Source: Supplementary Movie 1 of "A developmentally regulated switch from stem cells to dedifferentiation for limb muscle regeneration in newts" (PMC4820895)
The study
The authors amputate forelimbs of transgenic Japanese fire-bellied newts (Cynops pyrrhogaster) at different life stages and trace which cells supply muscle in the regenerated limb.

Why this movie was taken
It follows one forelimb of a living swimming larva (about 3 months old, stage 56-57), amputated in the middle of the forearm, under a fluorescence dissecting microscope. The transgene gives EGFP from a universal promoter. Tamoxifen, given at stage 47-53 before amputation, activates Cre made under a cardiac actin promoter, which switches cells from EGFP to mCherry; this is meant to label skeletal muscle fibres and their descendants permanently. Three panels, left to right: an unlabelled transmitted-light-like view, mCherry (red, labelled "Muscle") and EGFP (green). A heading gives the time, from "Before Amputation" to "Day 47". The last frame is dimmed, apparently a fade-out. No scale bar is visible in the frames supplied.

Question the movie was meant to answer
Where is the mCherry label before amputation and at each later time, in the stump and in any regrowing part of the limb?

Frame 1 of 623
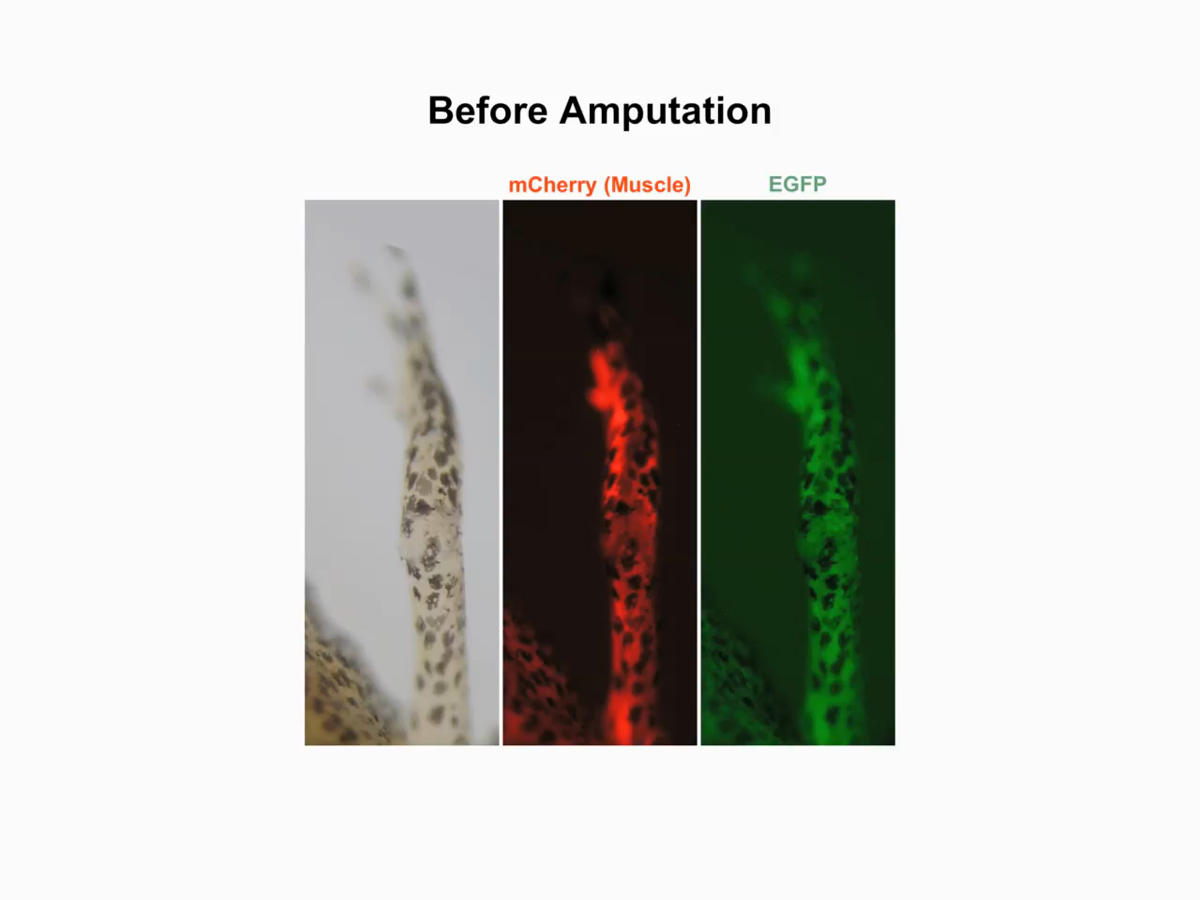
This larval newt forelimb still has its hand and digits: muscle lies around the skeleton, beneath skin dotted with pigment cells. Skeletal muscle fibres are multinucleate, post-mitotic cells that produce force, while satellite cells, mononucleate stem cells beside each fibre, normally supply nuclei for growth and repair. After amputation, a salamander closes the wound with epidermis and builds a blastema of proliferating progenitors. New muscle could come from satellite cells or from fibres that fragment into dividing cells, and the genetic label is meant to separate these sources. In a related line of this newt, the same kind of switch marked 17-42% of fibre nuclei and never satellite cells (PMC9343386). If fibres contribute, some mCherry should reappear beyond the cut; if unlabelled satellite cells do the work, new muscle should lack it.

Before amputation, mCherry runs along the arm and forearm into the palm, strongest there and near the arm base, but fades at the digits, where EGFP continues faintly. That fits a label in muscle, since digits probably hold little muscle tissue. A transverse crease with pale skin and broken-up pigment crosses the forearm, and mCherry is dimmer there; it may be a skin fold or a pressure mark from handling. The trunk flank also carries some signal, plausibly body-wall muscle. EGFP persists along the whole limb, as expected from unconverted skin and connective tissue, and fibres with only some switched nuclei could carry both proteins. Melanophores mask both signals in dark patches, so those gaps do not mean missing muscle.

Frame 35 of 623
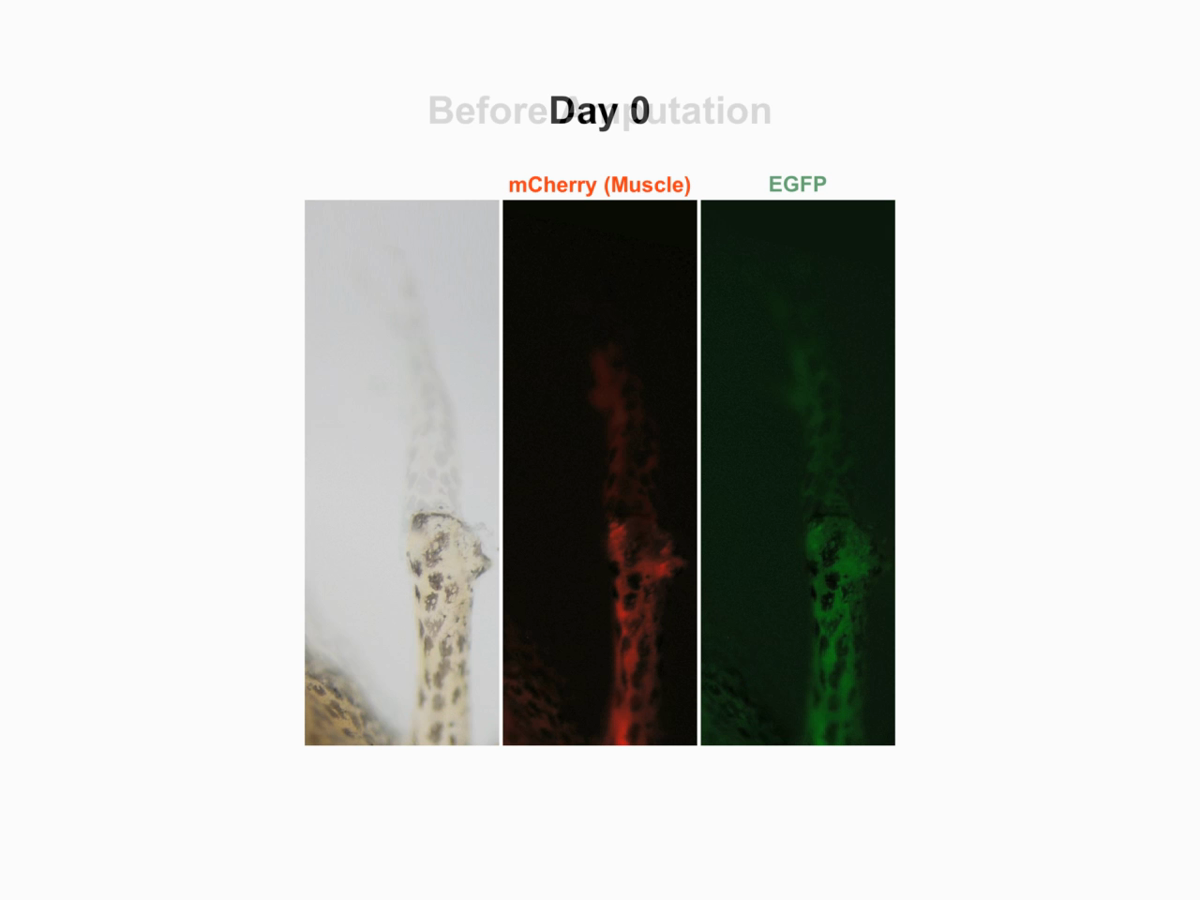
Amputation has removed the hand and the distal forearm, leaving a freshly cut stump; the faint limb still visible beyond it is only the earlier image fading out. The stump ends abruptly in a ragged, widened face, with tissue protruding on one side. mCherry reaches the cut and is patchily bright at both its edges, including the protrusion, so labelled muscle, or debris from it, probably lies exposed there. Severed fibres probably shortened and pushed soft tissue outward, although handling during the cut could also have displaced it. EGFP reaches the same level, as expected from cut skin and connective tissue.

No regrowth is visible yet. In other salamanders, epidermal cells crawl over such a wound within about a day, before a blastema forms. This cut face sets the baseline: lasting mCherry in tissue that later grows beyond it would point to labelled stump cells or their descendants. The overall dimming coincides with the image transition, so it does not show label loss.

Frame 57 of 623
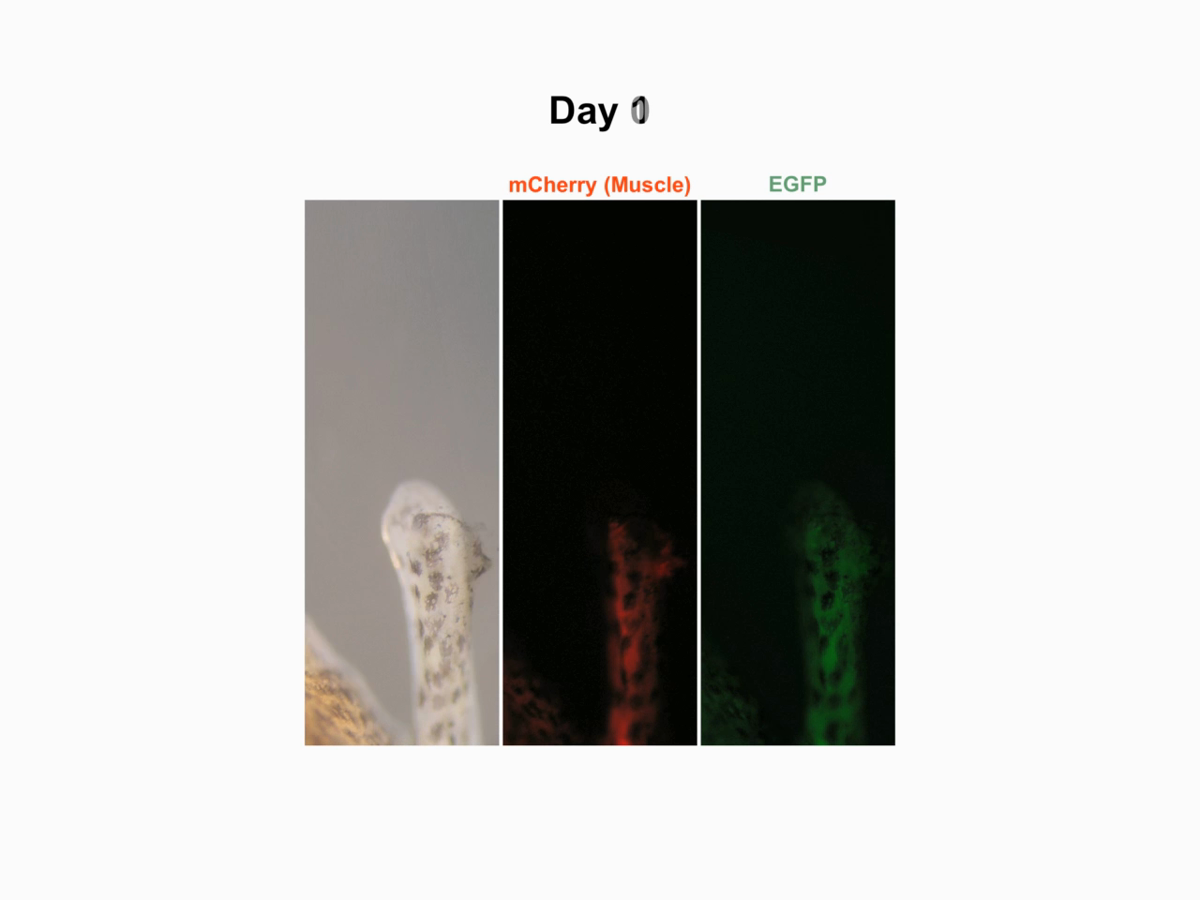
By day 1 the stump has probably sealed itself. A smooth, rounded end now covers the cut, while the ragged face and side protrusion still showing through belong to the fading day 0 image. In salamanders, epidermal cells at the wound edge migrate over the exposed tissue within a few hours without dividing (PMC5743758). That suits this speed, since one day is too short for a blastema. A narrow pale rim at the very tip is the likeliest new epidermis; pigment patches reach close to it, so much of the rounded end is probably old stump skin, swollen or drawn over the cut.

Faint EGFP extends into the end, consistent with unconverted epidermis. The mCherry still visible at the cut level and in the protrusion comes mostly from the fading day 0 image, so this blend cannot show where the day 1 muscle label ends, but none reaches the new tip. The limb lies differently in the two blended images, so its reach past the cut does not measure growth, and the dimmer mCherry does not show muscle loss.

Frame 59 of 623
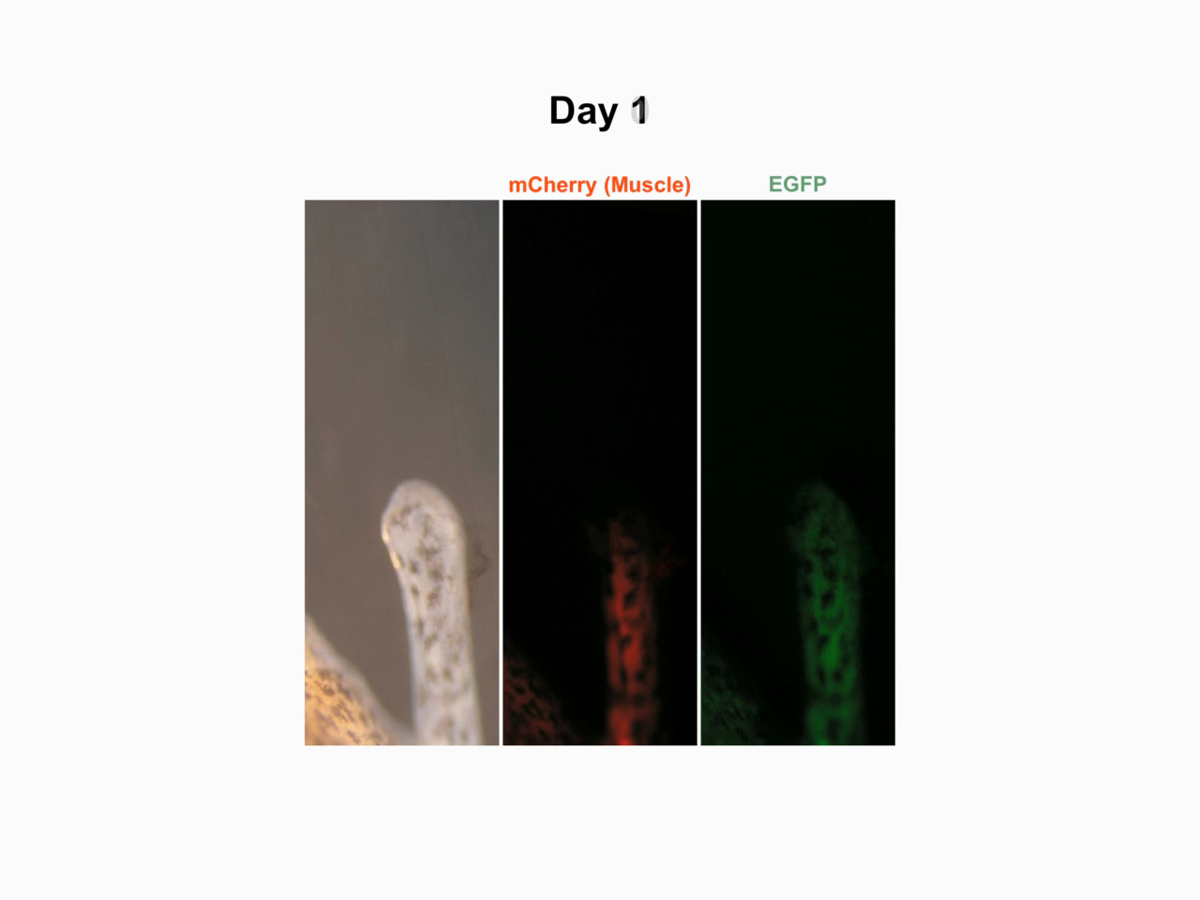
The stump spent its first day closing the wound rather than growing. This interval only clears more of the day 0 image, so the change is not two frames of biology, but it shows the day 1 stump better. The end is smooth and rounded, and the side protrusion survives only as a fading trace, so that tissue was probably shed, resorbed or drawn in. The narrow pale rim still looks like the only part likely to be new wound epidermis, with pigmented stump skin reaching close to it.

EGFP fills the rounded end almost to its edge, broken by pigment, whereas clear mCherry stops about one forearm width short of it, with only a ragged fringe beyond. Within a day the label has therefore withdrawn from the cut, where it lay on day 0. Severed fibres have probably recoiled or begun degenerating beneath the cover, though tilt or pigment could hide some label. Labelled muscle shows no outgrowth.

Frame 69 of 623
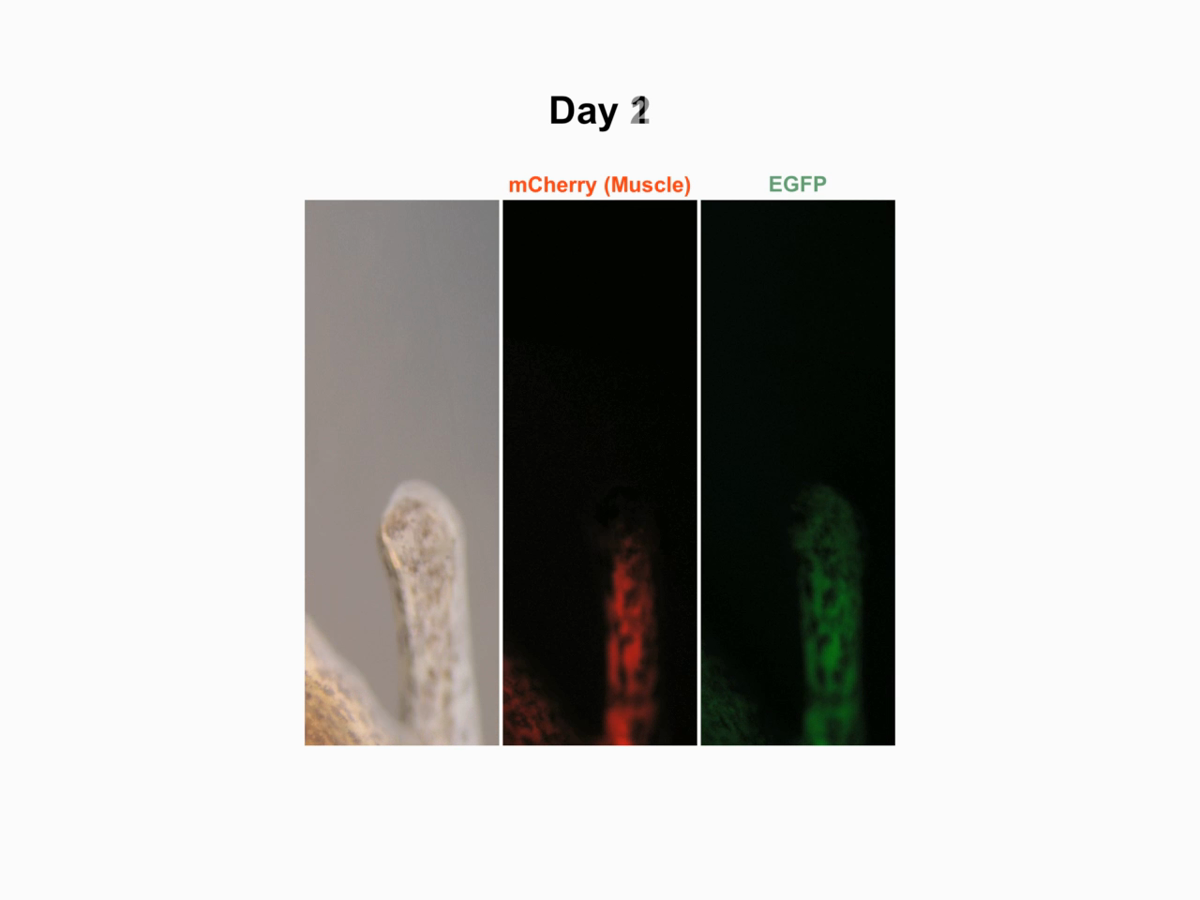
The stump is still in its repair phase, with no outgrowth visible as day 2 fades in. Its end stays rounded and reaches about the same level, and with the day 0 image gone, the side protrusion is absent on day 1, so that tissue was indeed lost or drawn in within the first day. In other salamanders, the wound epidermis thickens at this stage while immune cells and proteases clear damaged tissue and loosen cells beneath it. Such work would leave the limb's length almost unchanged, and it cannot be seen here directly.

mCherry still ends short of the tip while EGFP continues into it, so labelled muscle has not visibly entered the wound end. The stronger mCherry along the stump, shared by the trunk flank, more likely reflects exposure than new muscle. The pale border around the end comes from two stump images lying slightly apart, so it says nothing about the thickness of the epidermis.

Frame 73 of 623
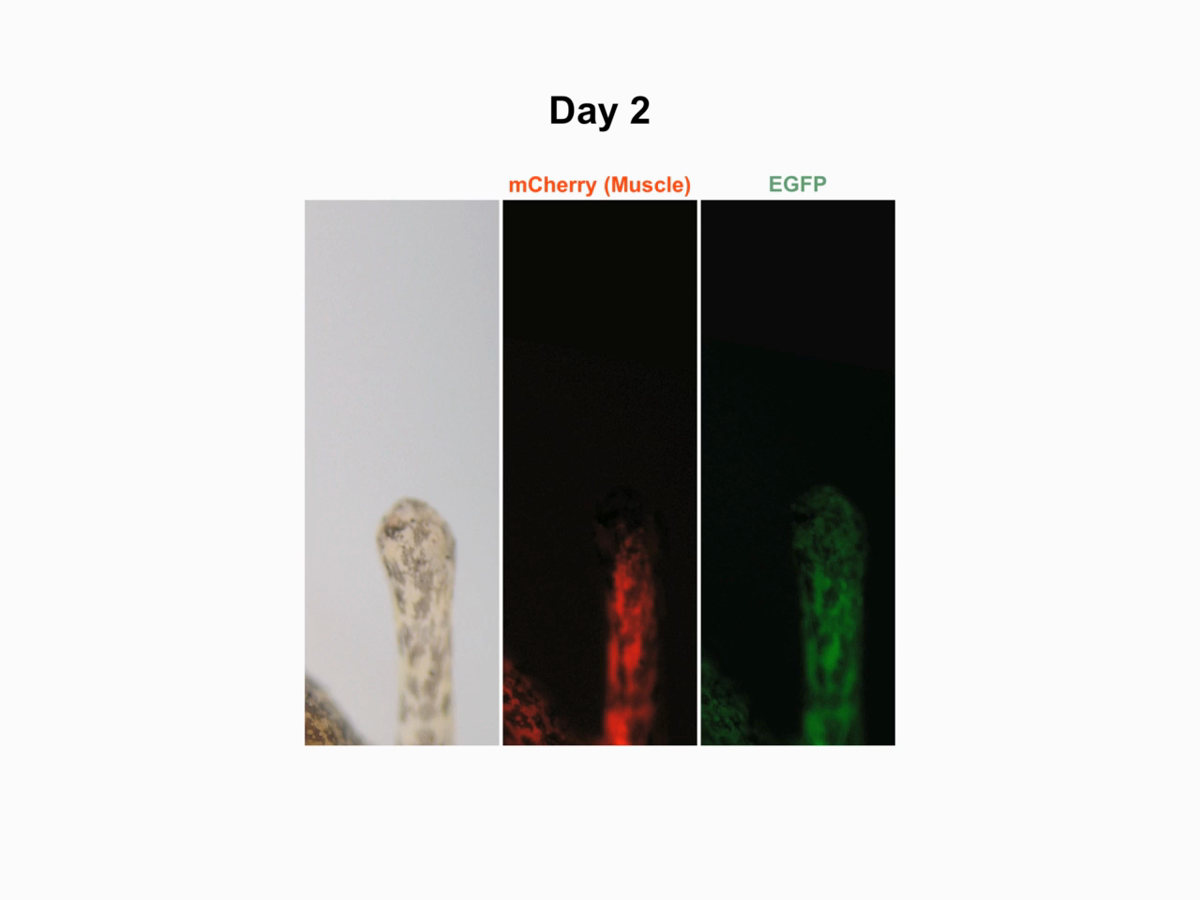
By day 2 the stump has closed over but not lengthened, and its end is slightly swollen, wider than the forearm just behind it. Inflammatory fluid and immune cells beneath the wound epidermis probably cause this, although skin bunched up as the cut contracted would give the same club shape. A blastema is unlikely this early, since in other salamanders progenitors take several days or more to accumulate. Melanophores reach close to the tip, leaving only a small, paler dome that may be wound epidermis.

mCherry stays strong along the forearm but drops off before the swollen end, where a short, speckled wedge of label points into it, while EGFP continues to the tip. The end therefore holds living unconverted tissue but little labelled muscle, as expected if cut fibres have recoiled or are degenerating there. In another newt experiment many fibres near the cut showed cell-death markers at two days (PMC4765497), which suits that reading, but no such marker is present here. Dense pigment over the tip could still hide some label.

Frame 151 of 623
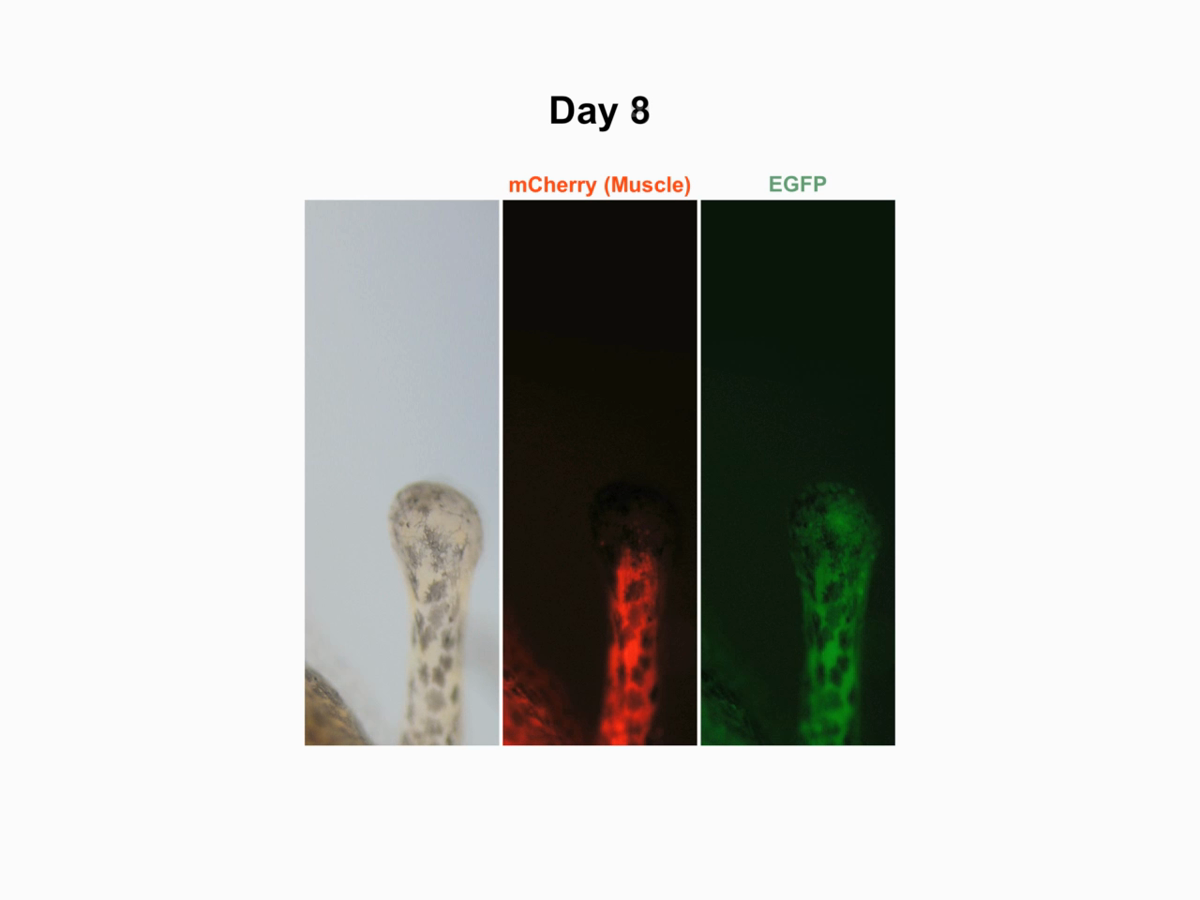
The stump has built up a round bulb over six days, probably as an early blastema begins to gather beneath the wound epidermis. The end widens gradually and bulges slightly further past the labelled muscle. Persistent swelling or dedifferentiating stump tissue could contribute, and single cells cannot be seen.

mCherry stays strong in the forearm, but the ragged wedge at its front fades day by day, leaving a clearer boundary at the bulb's base. Damaged fibre ends have probably been cleared or have retracted. A few small mCherry specks remain in the bulb's near half even on day 8; they could be fibre fragments, debris taken up by scavenging cells, or a few labelled cells. Around day 6 the melanophores drew their pigment into compact dots, a reversible colour response, yet the bulb's outer half stayed dark for mCherry. That weakens the idea that pigment alone hides label there.

EGFP fills the bulb and brightens in one patch on days 7 to 8, so living unconverted cells occupy it, perhaps connective-tissue progenitors as well as epidermis. A very faint mCherry haze over the same patch could be spill-over.

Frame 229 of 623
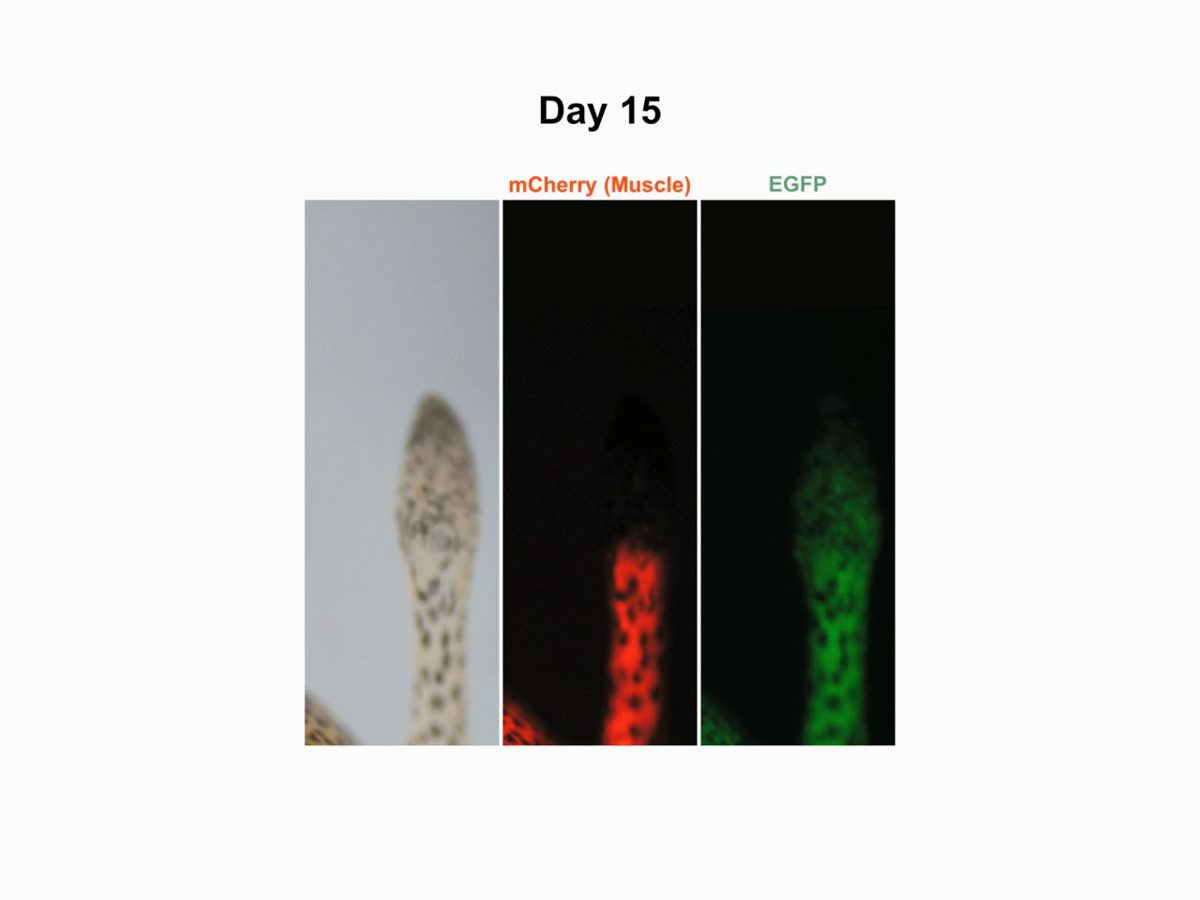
The stump has switched from repair to outgrowth and now carries a cone-shaped blastema. A small dome rises from the bulb around days 9 to 10 and lengthens into a cone, most clearly between days 12 and 14, while the bulb's shoulders narrow. Progenitors are probably dividing beneath the wound epidermis, which in other salamanders supplies growth signals together with nerves. Swelling alone would not explain such sustained, directional elongation.

Tissue beyond the labelled muscle has more than doubled in length, yet the mCherry front stays at the bulb's base and the cone remains dark. Labelled fibres or their descendants therefore make no detectable contribution so far, though sparse dim cells, or progenitors not labelled by the muscle switch, could be present.

EGFP extends through the bulb but is weak in the dusky tip. Fine pigment or dense tissue there may absorb light, or cells may express less transgene, so the tip's lack of mCherry is weaker evidence than the bulb's.

